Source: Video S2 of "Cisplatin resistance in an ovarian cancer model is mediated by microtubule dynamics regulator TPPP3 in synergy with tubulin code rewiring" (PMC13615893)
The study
The authors compare human ovarian cancer cells that are cisplatin-sensitive (1A9), cisplatin-resistant (1A9CP80, selected in rising cisplatin) and partly re-sensitized (1A9CP80R, resistant cells kept off the drug for about a year). They purify tubulin from each line and study microtubule dynamics in vitro and in cells.

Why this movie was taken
It is part of the comparison of the three purified tubulins. There are no cells in view. Microtubules grow from GMPCPP-stabilized seeds fixed to the glass, in 6 µM tubulin with GTP at 30 °C, and are seen without a label by interference reflection microscopy. Seeds are highlighted in blue; unhighlighted microtubule appears dark on grey. Three panels, left to right: tubulin from sensitive, resistant and re-sensitized cells. The labels name no added drug or protein. The printed clock runs from 0.00 to 45.44 min, about 0.16 min per frame (the methods give one image every 5 s). Scale bars 5 µm.

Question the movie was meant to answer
How do microtubules built from the three tubulins behave at their ends over time, and do they differ between the cell lines?

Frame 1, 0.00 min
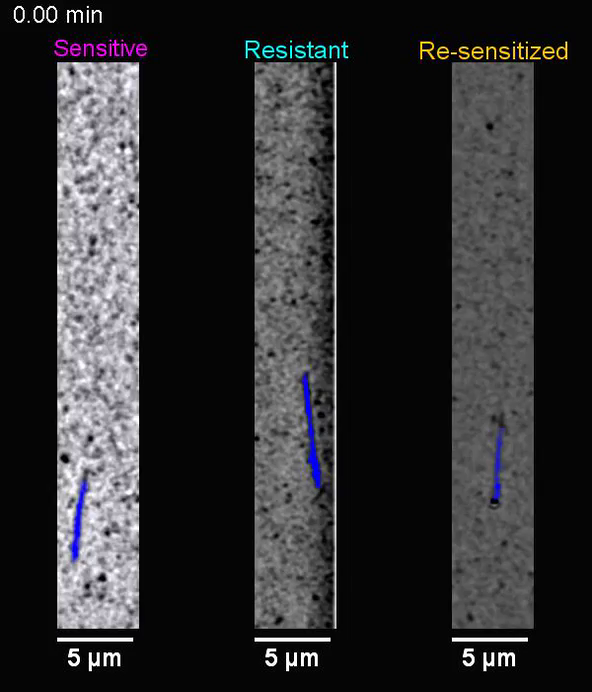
Each strip holds one microtubule seed fixed to glass and bathed in αβ-tubulin purified from one of the three cell lines. The seed is built with GMPCPP, a GTP analogue that is hydrolysed very slowly, so it stays intact and gives free tubulin a template to extend. From other work, GTP-tubulin adds to both seed ends, faster at the plus end, and hydrolyses its GTP soon after joining the lattice. A cap of GTP-tubulin holds the end together. If the cap is lost, protofilaments peel outward and the microtubule shrinks rapidly (catastrophe), usually back to the seed, from which it can regrow.

With no cells and no labelled regulators or drug, differences in growth speed, catastrophe or rescue should come mainly from the tubulin itself, such as its isotypes or modifications, or from anything copurified with it.

At this moment little polymer shows beyond the highlighted stretches, which are about 5 µm long for sensitive and re-sensitized tubulin and 7–8 µm for resistant. The highlight marks the seed only approximately and may also cover some GTP-grown polymer, so the seeds could be shorter. Faint dark stubs, roughly 0.7 and 1 µm long, at one end of the sensitive and re-sensitized seeds may be early extensions, but they barely stand out from background. Plus and minus ends cannot yet be assigned, and one still frame says nothing about rates.

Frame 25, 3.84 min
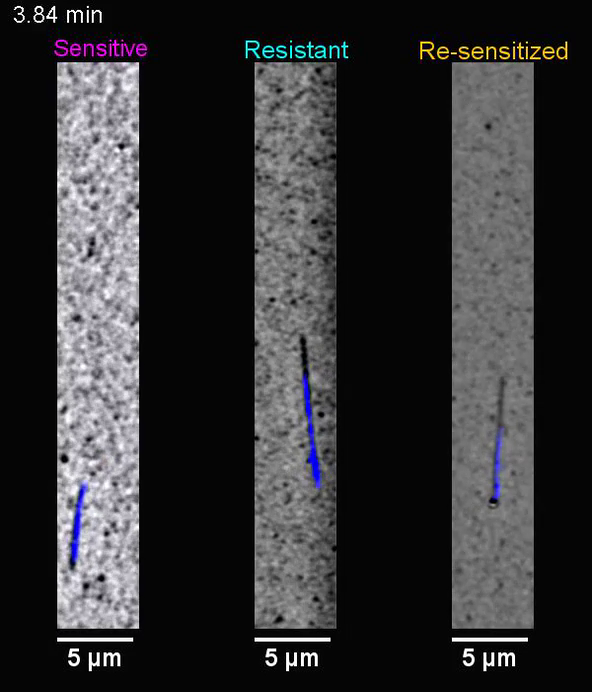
Resistant and re-sensitized tubulin are both elongating their seeds, while the sensitive microtubule has already gone through a catastrophe. The sensitive extension stalls about 0.9 µm beyond the highlight, carries an asterisk beside its tip from 1.92 to 2.40 min, and is gone within the next 0.3 min, together with the outermost half micron of highlight. The asterisk therefore probably marks a catastrophe: the cap was lost and the short extension depolymerized to the stable seed. A dark stub of about 0.4 µm at the other end is perhaps slow minus-end growth.

Resistant tubulin extends fairly steadily from one end to about 2.4 µm beyond the highlight. The re-sensitized extension lengthens from about 1 µm to 3.4 µm, which supports reading its stub as real polymer. Both gain roughly 0.65–0.7 µm/min, so tubulin is probably adding fast enough to keep a GTP cap ahead of hydrolysis. These growing ends are probably plus ends, since the opposite ends add little.

The opposite resistant end loses about 0.7 µm inside the highlight near 1.92 min while the plus end keeps growing, so that stretch was probably dynamic polymer and not seed. One microtubule per tubulin cannot establish a difference between the lines.

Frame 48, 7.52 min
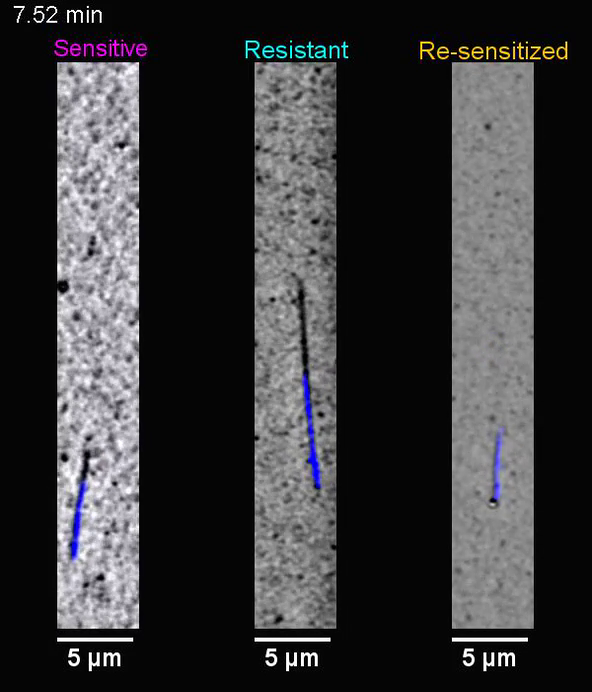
The re-sensitized microtubule has now gone through a catastrophe. Its extension reached about 5 µm, but growth slowed from about 0.5–0.6 to 0.2 µm/min over the last minute. An asterisk stands beside the nearly stationary tip from 6.40 to 6.88 min; about 2.6 µm is lost in the next 0.16 min, and the end is back at the seed by about 7.4 min. That start of shrinkage, near 16 µm/min, is far faster than growth, as expected when GDP-lattice peels apart after the cap is lost. The slowing may reflect a thinning cap, though the tip is faint. The asterisks thus seem to mark the end of growth, just before shrinkage becomes visible.

Resistant tubulin keeps adding at about 1 µm/min without visible plus-end shrinkage, reaching about 6 µm, so its cap has held so far.

The sensitive seed regrows about 2 µm at roughly 0.6 µm/min from the end that collapsed earlier, showing that the seed still templates assembly. Its opposite stub is lost abruptly near 4.6 min, so minus-end polymer can also undergo catastrophe. Catastrophe is partly random, so these single histories cannot rank the tubulins.

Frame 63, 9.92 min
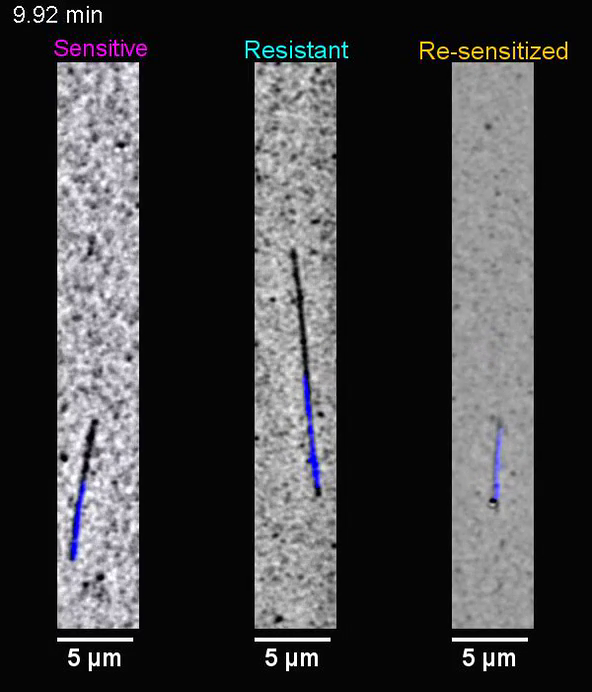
All three plus ends are growing, including the re-sensitized one, which restarts within about a minute of its catastrophe. Sensitive polymer lengthens from about 2 to 4 µm without visible plus-end shrinkage. That is roughly 0.8 µm/min, though the faint starting tip makes the rate uncertain. Resistant polymer gains about 2 µm to reach 8 µm, a similar pace. Once its extension is established, then, sensitive tubulin adds at a comparable rate, so its poor start probably reflected early cap loss more than slow elongation.

Re-sensitized tubulin stays bare only until about 8.2 min. A new extension then emerges at roughly 0.5 µm/min and stands about 0.7 µm beyond the highlight. The GMPCPP seed therefore still templates assembly, and re-forming a capped lattice on it costs only a short delay here.

The resistant extension changes angle between frames, probably thermal bending of a lattice anchored only through its seed. A dark stub of about 0.5 µm at its opposite end may be slow minus-end growth.

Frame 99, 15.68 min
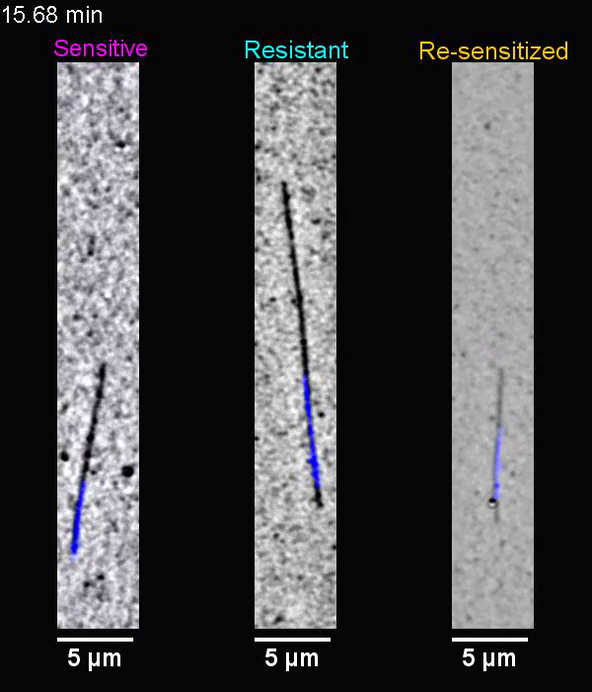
All three plus ends grow throughout, with no plus-end catastrophe or asterisk. The re-sensitized extension continues its restart, gaining just over 3 µm to reach 4 µm at a steady 0.5 µm/min, so its earlier nub was the start of a new GTP-capped lattice.

Sensitive polymer slows to about 0.3 µm/min until about 11.8 min, then grows at about 0.8 µm/min to nearly 8 µm. The slowdown did not end in catastrophe, so slow addition does not always cost the cap. Resistant polymer slows from about 1 to 0.6 µm/min but reaches about 12.5 µm, still without visible plus-end shrinkage. Such variation within one microtubule is as large as the spread between the strips.

The opposite ends of the resistant and re-sensitized seeds carry polymer about 1.2–1.5 µm long. Their much slower extension strengthens the reading that these are minus ends. The sensitive minus end regrows slowly, then loses about 1.2 µm within one frame at 13.76 min, including the outer part of the highlight. It stops where its previous stub collapsed, which is probably the true seed end. Its plus end keeps growing meanwhile, so the two ends switch independently.

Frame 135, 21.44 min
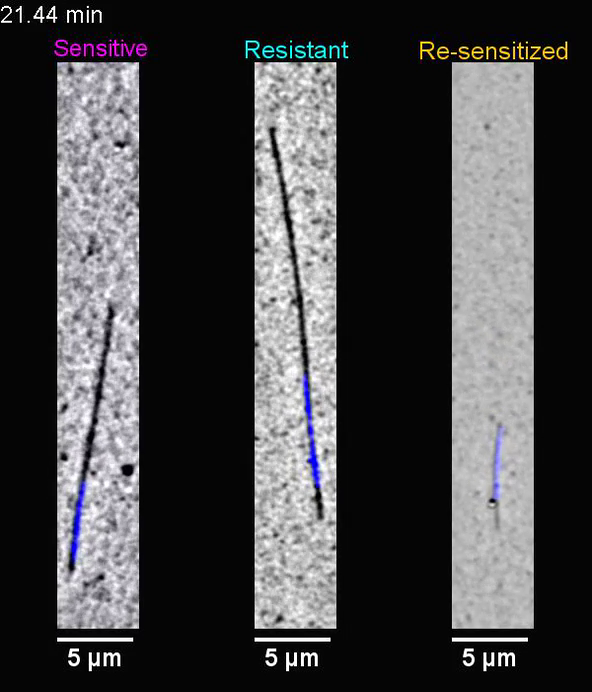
The re-sensitized microtubule has gone through another catastrophe, while sensitive and resistant tubulin keep their plus ends growing. The re-sensitized extension slows and stalls a little above 4 µm, is marked by an asterisk from 16.96 to 17.44 min, and is lost back to the seed by about 17.9 min, at up to roughly 18 µm/min. Stalling before collapse again fits a thinning GTP cap, though the tip is faint. A faint nub of about 0.4 µm then appears near 18.8 min, is marked from 19.36 to 19.68 min and disappears, so this was probably a brief regrowth that also lost its cap. By 21.44 min a new short extension has begun.

Its minus-end extension survives at about 2 µm. The stable GMPCPP seed separates the two ends, so depolymerization of one need not spread to the other.

Sensitive polymer reaches nearly 12 µm, speeding up from about 0.45 to nearly 1 µm/min, and re-forms a minus-end stub of about 0.7 µm. Resistant polymer grows steadily at about 0.6 µm/min to just over 16 µm. Its minus end abruptly loses about 0.9 µm near 17.9 min, yet keeps part of its extension and regrows, consistent with a rescue. Repeated collapse may hint at less stable re-sensitized tubulin, but this is one seed.

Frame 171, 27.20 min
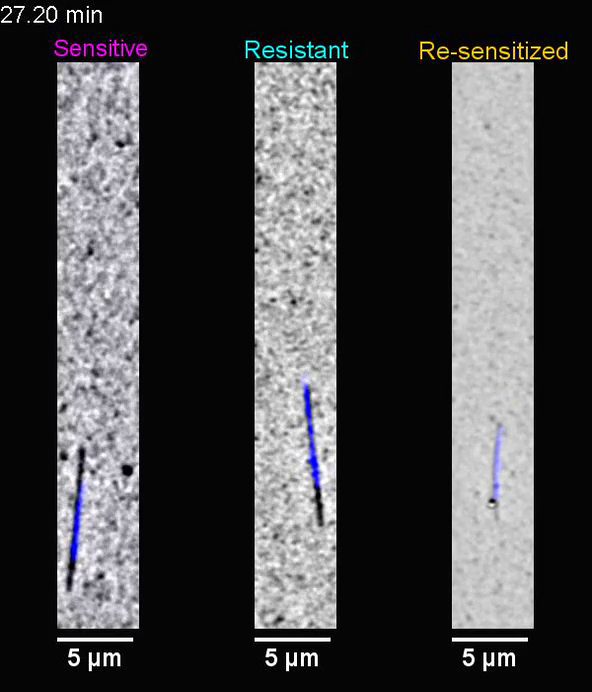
Sensitive and resistant tubulin have now both undergone catastrophe of their long plus-end polymers. Sensitive polymer stops lengthening near 12 µm, is marked from 21.92 to 22.40 min, and is lost by about 23.0 min. Resistant polymer slows to little more than 0.1 µm/min near 17 µm, is marked from 22.72 to 23.36 min, and is lost by 24.32 min. Both shrink at about 19 µm/min. Slowing first again fits a dwindling GTP cap, and neither long GDP-lattice shows a visible rescue.

Sensitive tubulin soon regrows over 2 µm at about 0.7 µm/min. The resistant seed stays bare for nearly 2 min before adding about 0.7 µm, so starting a new extension can be slow. Its collapse stopped about 1.7 µm inside the highlight, so that outer stretch had probably been dynamic polymer since the start, unless the seed end was lost or left the glass.

Re-sensitized tubulin builds about 1.8 µm, stalls, is marked from 24.80 to 25.12 min, and shrinks to the seed by 25.6 min. Its minus-end extension collapses abruptly near 22.7 min and regrows, whereas the other two minus ends lengthen slowly. Resistant polymer is therefore long-lived here, but not immune to catastrophe.

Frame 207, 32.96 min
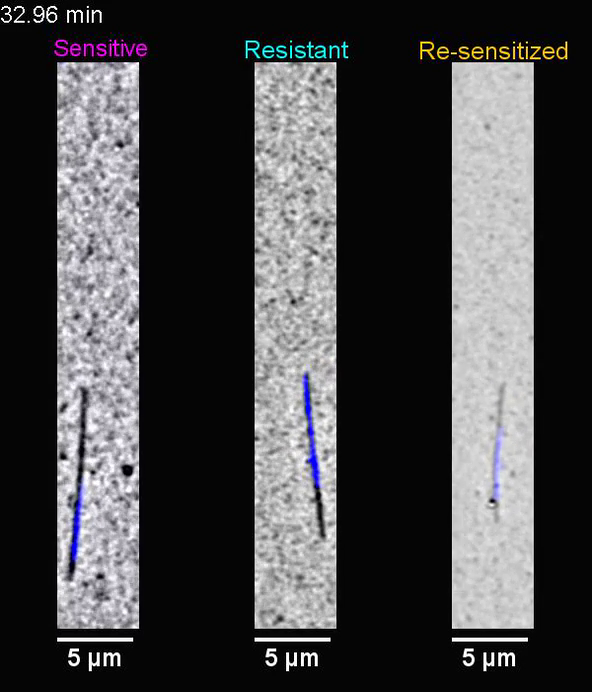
Plus ends in all three tubulins are rebuilding, interrupted by a second catastrophe of resistant tubulin. Its short regrowth had refilled the highlighted tip and stalled when an asterisk marked it from 29.12 to 29.44 min. About 1.5 µm was lost by 29.76 min, back to where the previous collapse had stopped, and tubulin then re-added it at roughly 0.5 µm/min. The highlight thus overshoots the stable seed here, and its outer 1.7 µm is dynamic polymer. A catastrophe so soon after regrowth, following more than 20 min without one, shows how variable cap loss is on a single end.

Sensitive tubulin grows steadily at about 0.65 µm/min to nearly 6 µm, and re-sensitized at about 0.45 µm/min to 3 µm, with no visible shrinkage.

Sensitive polymer also loses about 1.4 µm from its minus end within one frame after 32.00 min while its plus end keeps growing, so the two ends again switch independently. Over the next minute the remaining stub does not shrink further and seems to lengthen slightly, so this shrinkage was probably rescued. The resistant minus end gains about 0.7 µm, at only about 0.12 µm/min.

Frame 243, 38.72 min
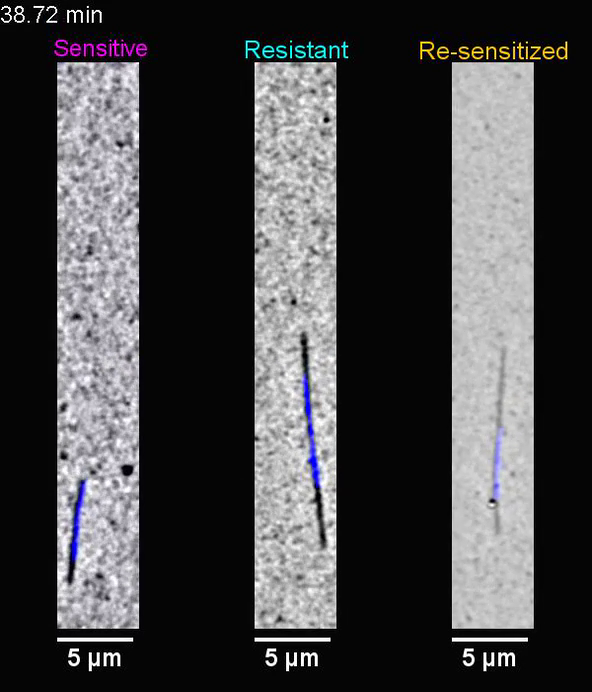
Sensitive tubulin's plus end undergoes another long-polymer catastrophe, while the resistant and re-sensitized plus ends keep growing. The sensitive extension reaches about 7.5 µm beyond the highlight, but its growth drops from roughly 0.6 to about 0.1 µm/min over nearly 2 min. An asterisk stands beside the tip from 36.80 to 37.12 min, and by 37.60 min the polymer has shrunk to the seed, at about 23 µm/min. The slowdown again fits a GTP cap eroding as hydrolysis catches up with addition, although earlier slowdowns in this same strip recovered, so slowing does not guarantee collapse. The seed has already regrown about 0.6 µm by 38.72 min, most of it within the highlight.

Its minus end keeps a stub of about 1.2 µm throughout, so the earlier shrinkage there had stopped short of the seed, consistent with a rescue.

Resistant and re-sensitized plus ends gain about 2.6 and 2.3 µm, near 0.5 and 0.4 µm/min, and their minus ends creep out at about 0.1 µm/min. The uninterrupted regrowth of re-sensitized polymer to just over 5 µm weakens the earlier hint that this tubulin is less stable.

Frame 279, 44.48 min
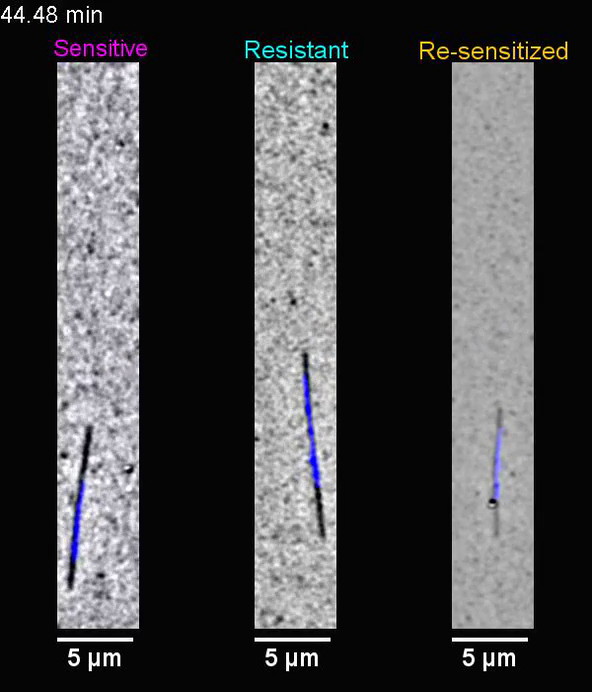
Resistant and re-sensitized tubulin have both gone through new plus-end catastrophes and are rebuilding, while sensitive tubulin regrows after its own. The re-sensitized tip stalls just beyond 5 µm, is marked from 39.04 to 39.52 min and is back at the seed by 40.00 min, shrinking at about 11 µm/min. Resistant polymer is still adding about 0.4 µm/min when marked from 39.20 to 39.52 min, then loses about 4.5 µm by 39.84 min, including the outer 1.7 µm of highlight. So an end can collapse with no slowdown resolvable here. The near coincidence is probably chance, as these are separate microtubules. Each seed then templates new GTP-capped lattice, reaching about 1.3 µm beyond the highlight.

Sensitive polymer slows to about 0.4 µm/min until 41.60 min, then grows at 0.7–0.8 µm/min to 3.6 µm, so another slowdown passes without catastrophe.

The resistant minus end, which had been creeping outward, drops about 1.6 µm between 42.56 and 42.88 min, then regrows about 0.6 µm. It stopped well short of the seed, so GDP-lattice shrinkage was probably rescued there, while its plus end kept growing. All three tubulins thus show repeated catastrophe and regrowth; ranking them needs many microtubules.

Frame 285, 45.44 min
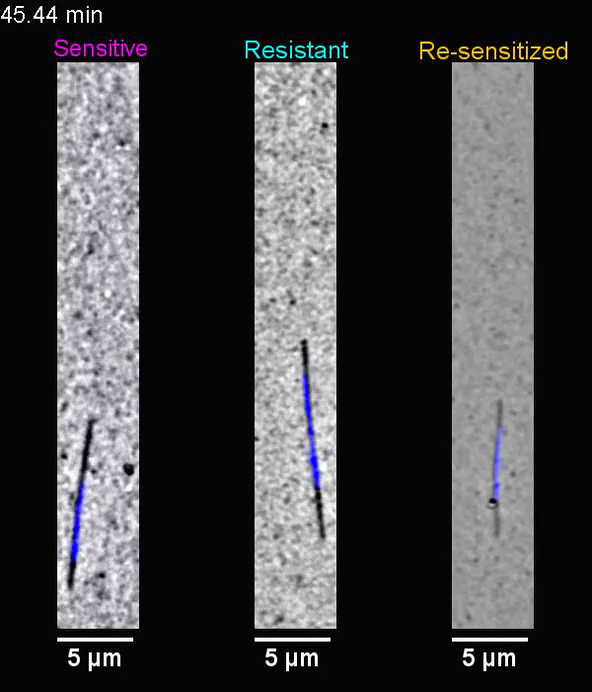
All three plus ends are still rebuilding when the movie stops, with no catastrophe in this last minute. Resistant polymer adds about 0.7 µm, and sensitive and re-sensitized polymer about 0.4 µm each. GTP-tubulin is therefore probably arriving fast enough at every tip to keep a cap. With gains this small over one minute, the faster resistant growth is within the variation already seen on single ends.

The minus ends barely change. The resistant one holds at about 3.4 µm after its abrupt shortening, which supports a rescue there rather than continuing shrinkage.

Across the 45 min, each tubulin built polymer at broadly 0.4–1 µm/min when growing steadily and collapsed repeatedly at its plus end: three times each for sensitive and resistant, and five times for re-sensitized if its brief regrowth near 19 min is counted. Resistant polymer grew longest, about 17 µm beyond the highlight. These could reflect real differences in cap stability or chance on one seed per tubulin; this movie cannot separate them.

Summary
Each GMPCPP seed templates αβ-tubulin addition at both ends. From other work, a GTP-tubulin cap protects the hydrolysed lattice, and losing it causes catastrophe. Plus ends, inferred from their faster growth, added roughly 0.4–1 µm/min during steady growth, then shrank at roughly 10–25 µm/min where this could be resolved, back to the seed.

Sensitive polymer lost a short extension by 2.7 min. It then grew to about 12 µm, collapsed by 23.0 min, regrew to about 8 µm and collapsed again by 37.6 min. Resistant polymer grew for over 23 min to about 17 µm beyond the highlight, was lost by 24.3 min, and collapsed again by 29.8 and 39.8 min. Re-sensitized polymer reached about 5 µm and was lost by 7.4 min, then again by 17.9, 25.6 and 40.0 min, with a brief regrowth lost near 19.8 min. All three plus ends were rebuilding at 45.44 min. Probable minus ends grew more slowly, at about 0.1–0.2 µm/min to about 2–4 µm, and switched independently of the plus ends.

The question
The movie answers the first half clearly and the second only partly. All three tubulins show dynamic instability: slow growth, abrupt collapse and regrowth from the seed (long extensions at 21.44 min; bare sensitive plus end at 37.76 min, regrown by 45.44 min). Resistant polymer grew longest and kept its first extension longest, while the re-sensitized plus end collapsed five times against three for each of the others, in about 40–43 min of growth each. Steady growth rates overlap, with the re-sensitized end slightly slower on the whole. Any difference would therefore more likely lie in catastrophe timing than in elongation, but counts of five and three on one seed per tubulin cannot show this, and resistant polymer itself later collapsed after only short regrowth.

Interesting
First, plus ends usually slowed before catastrophe. In nine of eleven collapses growth fell to about 0.2 µm/min or less in the last minute, which was uncommon at other times. The resistant collapse near 39.5 min showed no such slowing, and the brief re-sensitized regrowth was too short to judge. I am fairly sure of the slowing, less of the cause. Cap thinning would fit other work, where faster-growing ends carry longer EB caps and are more stable [PMC4829430], but defects at the tip could also act. Tracking many tips with labelled EB protein as a cap reporter would test it.

Second, three minus-end collapses stopped short of the seed (resistant at 17.9 and 42.8 min, sensitive at 32.1 min), although other minus-end stubs were lost entirely. No plus end showed a rescue before reaching its seed. Minus-end lattice may be rescued more readily; confidence is low with so few events. Polarity-marked seeds and rescue counts at both ends would test it.

Third, restart delays varied from under half a minute to nearly 2 min, the longest after the long resistant collapse at 24.3 min. Starting a new extension on the seed may therefore be a chancy step. Confidence is low, since very short regrowth could be missed. Measuring restart delays on many seeds across tubulin concentrations would test it.

